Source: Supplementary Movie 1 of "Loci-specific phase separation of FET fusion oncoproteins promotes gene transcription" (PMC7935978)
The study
The authors use purified proteins and single DNA molecules, with no cells, to ask how cancer-linked FET fusion proteins behave on DNA and how this relates to transcription. EWS-FLI1, the Ewing sarcoma fusion, joins the low complexity domain of EWS to the DNA-binding domain of FLI1, which recognises GGAA motifs.

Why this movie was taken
It films EWS-FLI1 being added to a DNA curtain, in which many Lambda DNA molecules, each tethered at one end to a lipid bilayer, are lined up at nanofabricated barriers and stretched by buffer flow (0.4 ml/min). Each DNA carries an inserted stretch of 25 GGAA repeats. DNA is stained with YOYO-1 (green); 100 nM mCherry-EWS-FLI1 (magenta) is injected. Imaging is wide-field TIRF, single panel; the first frame is green and the last magenta. No clock or scale bar is visible in the two frames seen, and the frame interval is not given. Signals stuck to the surface, not on DNA, can also appear.

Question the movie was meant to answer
Does EWS-FLI1 associate with the DNA molecules, and if so, where along them and in what pattern?

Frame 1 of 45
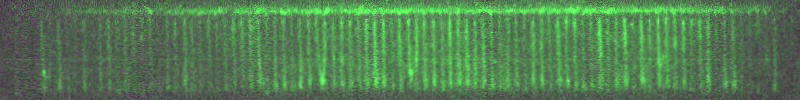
The curtain is bare DNA awaiting protein: dozens of Lambda molecules lie parallel, each anchored by one end to a fluid lipid bilayer and drawn out by buffer drag. YOYO-1, which intercalates along the double helix, traces each as a nearly continuous line running from a bright band, probably where the tethered ends collect at the barrier, to free ends that finish at a similar distance downstream. That shared length says most molecules are close to full length and well extended. Some free ends are brighter, probably because tension is lowest there and the DNA coils more.

EWS-FLI1 brings two activities to this template. Its FLI1 domain reads GGAA, and in Ewing sarcoma cells the fusion turns GGAA microsatellites into enhancers; its EWS low complexity domain makes weak, multivalent contacts with other copies. The 25 repeats span only about 100 base pairs of a roughly 48.5-kilobase molecule, but single GGAA motifs should also occur by chance throughout Lambda. Binding restricted to the array would therefore give one aligned row across the curtain, whereas use of scattered motifs, or nonspecific binding, would decorate the molecules more widely.

No distinct mCherry signal lies on the DNA yet, so this frame serves as the map for placing later binding.

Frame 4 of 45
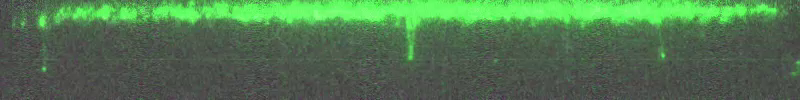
The DNA molecules have recoiled to their tethers, most likely because buffer flow was paused. Without drag, nothing opposes the entropic elasticity of the double helix, so each molecule collapses from a stretched line into a random coil beside its anchor. Nearly all the lines vanish together while the YOYO-1 band at the barrier thickens and brightens, which means the DNA has moved there; breakage would have washed it away. Compaction by EWS-FLI1 could also shorten DNA, but no distinct mCherry signal accompanies this change.

The recoil shows that most molecules are held at one end only and are otherwise free of the surface, so protein seen later along flow-stretched DNA can be told from material stuck to the surface. Three exceptions stay extended, each ending in a bright spot and probably snagged on the bilayer or glass. Two of them already carried a bright spot near the free end, and in one that spot now appears about a fifth of the DNA length nearer the tether. It was therefore probably DNA coiled at a slack end that caught during recoil, rather than a point already stuck in place.

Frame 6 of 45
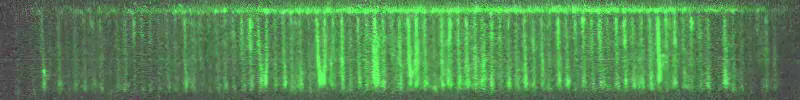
Flow drag has returned, and the DNA molecules have stretched out from their tethers again. The lines reappear across the curtain, their free ends reach the same distance downstream as before the pause, and the YOYO-1 band at the barrier thins as the coiled DNA pays out of it. This full recovery confirms that the collapse was entropic recoil. Compaction by bound EWS-FLI1, or crosslinking between neighbours, should have left some molecules short or tangled, and few if any are. The broader, brighter lines are probably two or more molecules lying too close to resolve.

Many molecules that had recoiled freely are again brighter at their free ends, which supports low tension there.

No distinct mCherry signal lies along the DNA, so EWS-FLI1 has either not arrived or not bound detectably. Resumed flow could be what carries it in.

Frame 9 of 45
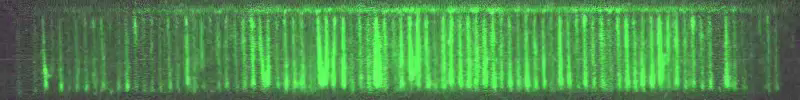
The DNA molecules hold steady extension under flow, still with no sign of EWS-FLI1. Their free ends stay at the same distance from the barrier, but YOYO-1 along each line is brighter, by about a quarter near the tethers and nearly a half toward the free ends, while the band at the tethers has thinned and dimmed. Because the reach did not increase, this is probably not more DNA being drawn out. Further dye binding is one explanation. Steady drag also damps the sideways fluctuations of a polymer held at one end, keeping it within the thin layer that TIRF illuminates, so the gain in brightness need not mean more bound dye.

EWS-FLI1 bridging distant sites on a molecule should pull its free end back toward the tether, and none visibly shortens. No mCherry row marks the GGAA array, nor does signal decorate the rest of Lambda. The protein has probably not reached the curtain, although weak binding could be hidden under the strong YOYO-1 signal.

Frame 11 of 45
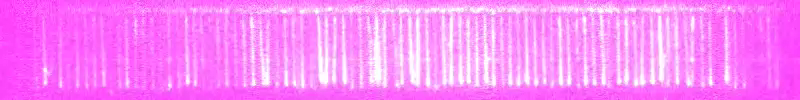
EWS-FLI1 has probably reached the curtain in the flowing buffer, but its binding to DNA cannot yet be told from protein passing by. The mCherry signal fills the whole field, including areas beyond the curtain. Free protein at 100 nM would give such a haze, and binding confined to DNA would not. Switching on mCherry excitation or changing the display could also raise the signal everywhere, so the exact arrival time is uncertain. The haze saturates most of the field, so any mCherry spots or row at the GGAA array would be hidden.

The DNA lines look mixed in signal, but YOYO-1 overlaid on a uniform mCherry background would produce that without any binding. The molecules themselves have changed slightly: nearly all free ends now sit about 3-4% of the DNA length closer to the tether, while the barrier band has not moved. Bound EWS-FLI1 bending or locally folding the helix could do this. So could slightly weaker drag as the sample enters, or loss of YOYO-1, whose intercalation lengthens DNA (PMC3799460). Neighbouring molecules keep their spacing. Protein that stays on the lines once the free pool washes through would be firmer evidence of binding.

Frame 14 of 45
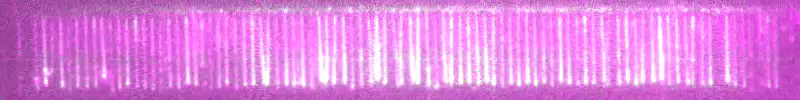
EWS-FLI1 is now bound to the DNA. As the haze of free protein fades, mCherry stays along the lines, the firmer evidence the last note asked for. A passing plug of protein would explain the fading: in the same group's published protocol the sample enters from a 50-µl loop (PMC10195810), which at 0.4 ml/min would pass in about 8 s. Changes in excitation or display scaling could contribute. Molecules at the sparse edge of the curtain, where YOYO-1 is faint, now stand out mainly by mCherry, so dye overlaid on background cannot explain their signal.

The protein covers long, uneven stretches of many molecules rather than a single aligned row. This suggests that it also occupies scattered GGAA motifs or binds nonspecifically; low complexity domain contacts might help hold it there, but this frame cannot test that. Any extra enrichment at the 25-repeat array is still hidden by the broad signal and remaining haze. The free ends lie about 5% short of their reach before protein, slightly further back than at frame 11. Binding may therefore shorten the DNA a little, although weaker drag or dye loss would look the same.

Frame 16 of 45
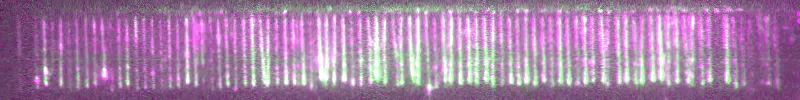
EWS-FLI1 stays on the DNA as the background of free protein drops, and its uneven distribution now shows. mCherry persists as beads and longer patches, relatively strongest in the half nearer the tethers, while YOYO-1 dominates many molecules toward their free ends. Because this bias is shared across the curtain, it probably reflects Lambda sequence, perhaps differing GGAA density or base composition along the molecule. YOYO-1 was already somewhat brighter toward the free ends before protein, which exaggerates the contrast. No single sharp row marks the 25-repeat array, so binding still extends well beyond it.

The haze has fallen again since frame 14, as expected while free protein washes out, although a change in excitation or display is not excluded. Retention on DNA does not depend on that choice, since the lines keep mCherry contrast against a darker surround. The free ends remain about 5% short of their protein-free reach and have not retreated further. Any compaction by bound EWS-FLI1, or by low complexity domain contacts between its copies, is therefore small under this drag.

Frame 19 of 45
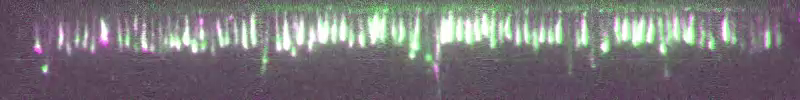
The DNA molecules have recoiled toward their tethers and carried EWS-FLI1 with them. Nearly all have shrunk from steady extension to about half their length, as thick, bright bundles with ragged ends. Such a uniform change across the curtain points to a drop in flow drag; compaction driven by protein alone should vary more between molecules.

The recoil is a good binding test. mCherry now overlaps YOYO-1 in the shortened molecules, and the area they vacated holds almost no mCherry lines, so most of the protein was riding on DNA and little was stuck to the surface. A few thin strands remain extended, probably snagged.

Unlike the bare DNA at frame 4, which collapsed almost onto the barrier, these molecules still project downstream. Flow may only have slowed, recoil may be incomplete, or bound EWS-FLI1 may be linking neighbouring segments through its low complexity domains. Whether they regain full length under renewed flow would help separate these.

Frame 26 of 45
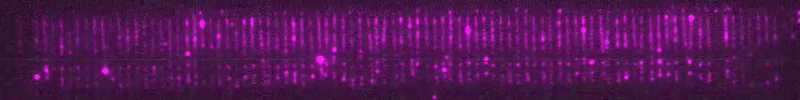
The DNA molecules have returned to their former extension with EWS-FLI1 still bound, so the half-length recoil was reversible and any protein links between DNA segments were too weak or too few to hold it against drag. YOYO-1 is gone everywhere at once, most likely because its laser was turned off, as the same group's protocol does once protein has arrived (PMC10195810); the mCherry lines show that the DNA remains.

Seen alone, EWS-FLI1 forms a pattern repeated across molecules: nearly continuous coverage with beads in the tether-proximal half, a depleted stretch just past the middle, then two main aligned rows of spots, about 0.7 and 0.85 of the way to the free ends. Sharing of this register points to Lambda sequence, probably GGAA density, and refines the simple bias described at frame 16. The nearer row may be the 25-repeat array: the protocol tethers Lambda by an end-specific oligonucleotide and inserts the repeats at XhoI/NheI sites, which should fall near there if this curtain was built the same way. Nothing in the frame marks the site.

A few spots are much larger, probably protein clusters; some have moved downstream with the stretched DNA, so they are not stuck to the surface. Most positions then hold while mCherry dims by about 14%, by bleaching or slow dissociation.

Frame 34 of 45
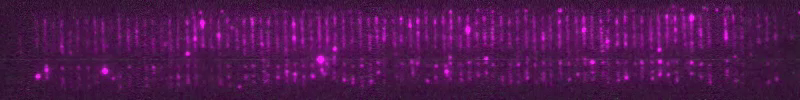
EWS-FLI1 holds its arrangement on most of the stretched DNA, losing about 10% of its signal. The tether-proximal coverage, the depleted stretch and the rows nearer the free ends all keep their register. Widespread sliding or coalescence would have blurred or redrawn this pattern, so most bound protein appears to stay near its sites, although short hops and exchange with free protein at the same sites would go unseen.

One molecule is a clear exception. Small spots around its depleted stretch shift step by step toward the free end, and most of their signal gathers near the first aligned row, while spots closer to its free end barely move. The protein is therefore moving along this DNA or folding a short length of it, as mobile, self-associating clusters might.

Another cluster had been held well beyond the usual reach of the free ends. By frame 34 it is gone from there, and one of similar brightness sits back among the neighbouring ends, probably because a snagged molecule let go. A third large cluster shifts slightly downstream. The fainter coverage dims unevenly, which fits bleaching or slow dissociation, and the outermost spots on other molecules mostly keep their reach, so no new compaction appears.

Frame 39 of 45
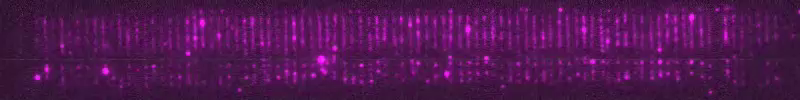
EWS-FLI1 keeps its arrangement along most of the stretched DNA, and total bound signal is almost unchanged since frame 34, so the population is close to steady. The tether-proximal coverage, the depleted stretch and the aligned rows stay in register. Most large clusters keep their places on individual molecules. Small spots brighten or fade between views without a shared trend, probably from motion of the flexible DNA and noise, though local exchange of protein could contribute.

A few molecules still change. On the molecule whose spots were gathering at frame 34, they now form one brighter cluster level with the first aligned row, and the summed signal there is nearly constant, so existing protein has merged rather than new protein arriving. This is the behaviour expected of self-associating clusters, but protein-bound DNA folding together would look similar. One large cluster also continues slowly downstream.

A few isolated spots lie beyond the usual reach of the free ends. At least two have moved several percent of the DNA length further out since frame 36, so they are not fixed to the surface and probably ride on molecules that are longer or slowly extending. Elsewhere the persistence fits binding set by Lambda sequence, but cannot separate long-lived contacts from replacement at the same sites.

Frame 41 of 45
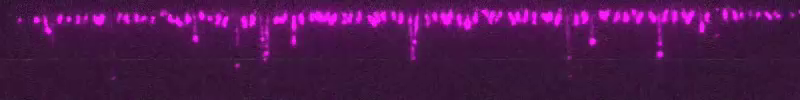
EWS-FLI1 has been carried back to the tethers as the DNA recoils, most likely because flow was stopped. Nearly all the mCherry lines, rows and large clusters leave the downstream area together, while bright clumps form along the barrier where the coiled DNA concentrates its bound protein. Summed over the field, mCherry is nearly the same as at frame 39, so the protein moved rather than washed away. Nearly all the pattern read along the stretched molecules was therefore on DNA. That includes the isolated spots beyond the usual reach: none remains there, and one now sits partway along a strand that has shortened toward the barrier.

These molecules collapse as close to the barrier as bare DNA did at frame 4, so the half-length state at frame 19 was probably slowed flow or incomplete recoil rather than protein linking. Several strands stay extended, many ending in bright spots, perhaps where protein clusters snag the surface.

Bound EWS-FLI1 may make contacts between segments in these dense coils, but entropy alone explains the collapse; re-extension would test whether any contacts resist drag.

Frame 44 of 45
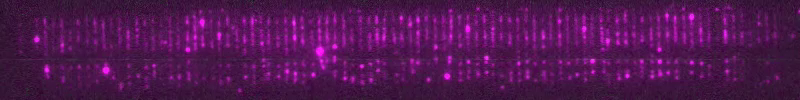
EWS-FLI1 has ridden the DNA back out to full extension, most likely because flow resumed, so this is the re-extension test the last note asked for. Few if any bright clumps remain at the tethers, and most molecules regain their former reach with their total mCherry signal intact. For nearly all molecules, any contacts EWS-FLI1 made between segments or neighbours while crowded together were therefore too weak or too few to resist drag.

The protein also returns in the same register: near-continuous coverage in the tether-proximal half, a depleted stretch just past the middle and aligned rows toward the free ends. About nine in ten of the spots followed before the recoil come back within 3% of the DNA length of their old place. Coiling did not scramble this map, which strengthens the case that Lambda sequence sets it, whether through long-lived binding or exchange at the same sites. Two of the spots beyond the usual reach also return there, so they ride on DNA.

A few clusters return elsewhere. The large one at the curtain's edge now sits about half the DNA length nearer the tether, at similar brightness, and a few others come back up to a tenth closer. Protein bridging that holds a loop shut could do this, as could snagging on the surface or movement along the DNA while coiled.

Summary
Lambda DNA tethered at one end to a fluid bilayer stretches under flow drag and recoils when drag falls, so protein bound to it moves with the molecule. Bare DNA collapsed at frame 4 and fully re-extended by frame 6. An mCherry haze appeared at frame 11, and by frame 14 EWS-FLI1 coated much of the DNA; over the same frames the free ends drew back by about 5%. A partial recoil at frame 19 carried the protein along. By frame 26 the DNA was extended again, and mCherry alone showed a shared pattern: near-continuous tether-proximal coverage, a depleted stretch just past the middle and aligned spots toward the free ends. This pattern held through frame 39 on most molecules, went to the barrier with the coiled DNA at frame 41 and returned at frame 44 with almost no loss of signal. EWS-FLI1 therefore stays associated while shortening stretched DNA slightly, if at all. FLI1 recognition of scattered GGAA motifs probably sets the pattern; low complexity domain contacts may add protein at some sites, but this movie cannot test that.

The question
Yes, EWS-FLI1 associates with the DNA. Frames 14–16 show mCherry along the lines, and the movements at frames 19, 41 and 44 show that most of it rides on DNA rather than on the surface. It binds at many places, in a pattern repeated between molecules and clearest in frames 26–39 and 44. The same group's protocol describes this arrangement, with the first half of Lambda covered and 2–3 spots in the second half, which contains the array (PMC10195810). The movie answers association and overall pattern clearly, but specificity for the 25-repeat array only partly. The aligned row about 0.7 of the way to the free ends is the best candidate for the array, but no site marker identifies it and binding extends well beyond it. This movie contains no control without the insert or with FLI1 alone. Its 45 frames hold only 18 distinct views with unknown gaps, so rates and dwell times cannot be read.

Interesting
1. EWS-FLI1 covers the tether-proximal half and largely avoids a stretch just past the middle. This could reflect GGAA density or base composition. I am confident of the pattern, less so of its cause. Compare mCherry profiles with the Lambda motif map, reverse the tethered end and mutate FLI1's DNA-contacting residues.

2. A few clusters move or merge. On one molecule small spots travel toward the free end between frames 26 and 39 and become one brighter cluster with nearly constant total signal; I am fairly confident of the movement, less so of whether it is fusion or DNA folding. The large cluster at the curtain's edge returns at frame 44 about half the DNA length nearer the tether, perhaps through bridging, snagging or movement while coiled. Test with FLI1 alone, low complexity domain mutants, prespun protein, and fusion and photobleaching-recovery assays.

3. The free ends draw back by about 5% when protein arrives. Bending or local folding by EWS-FLI1, slightly weaker drag and loss of YOYO-1 all fit. Repeat with buffer alone, without dye and with a label at the free end. Coiled, protein-loaded DNA nevertheless reopens under flow with its pattern intact, so contacts between distant segments are mostly weak, few or slow to form. Vary the pause, protein concentration and flow, and measure force with optical tweezers; swapping protein colours would separate long-lived binding from exchange.

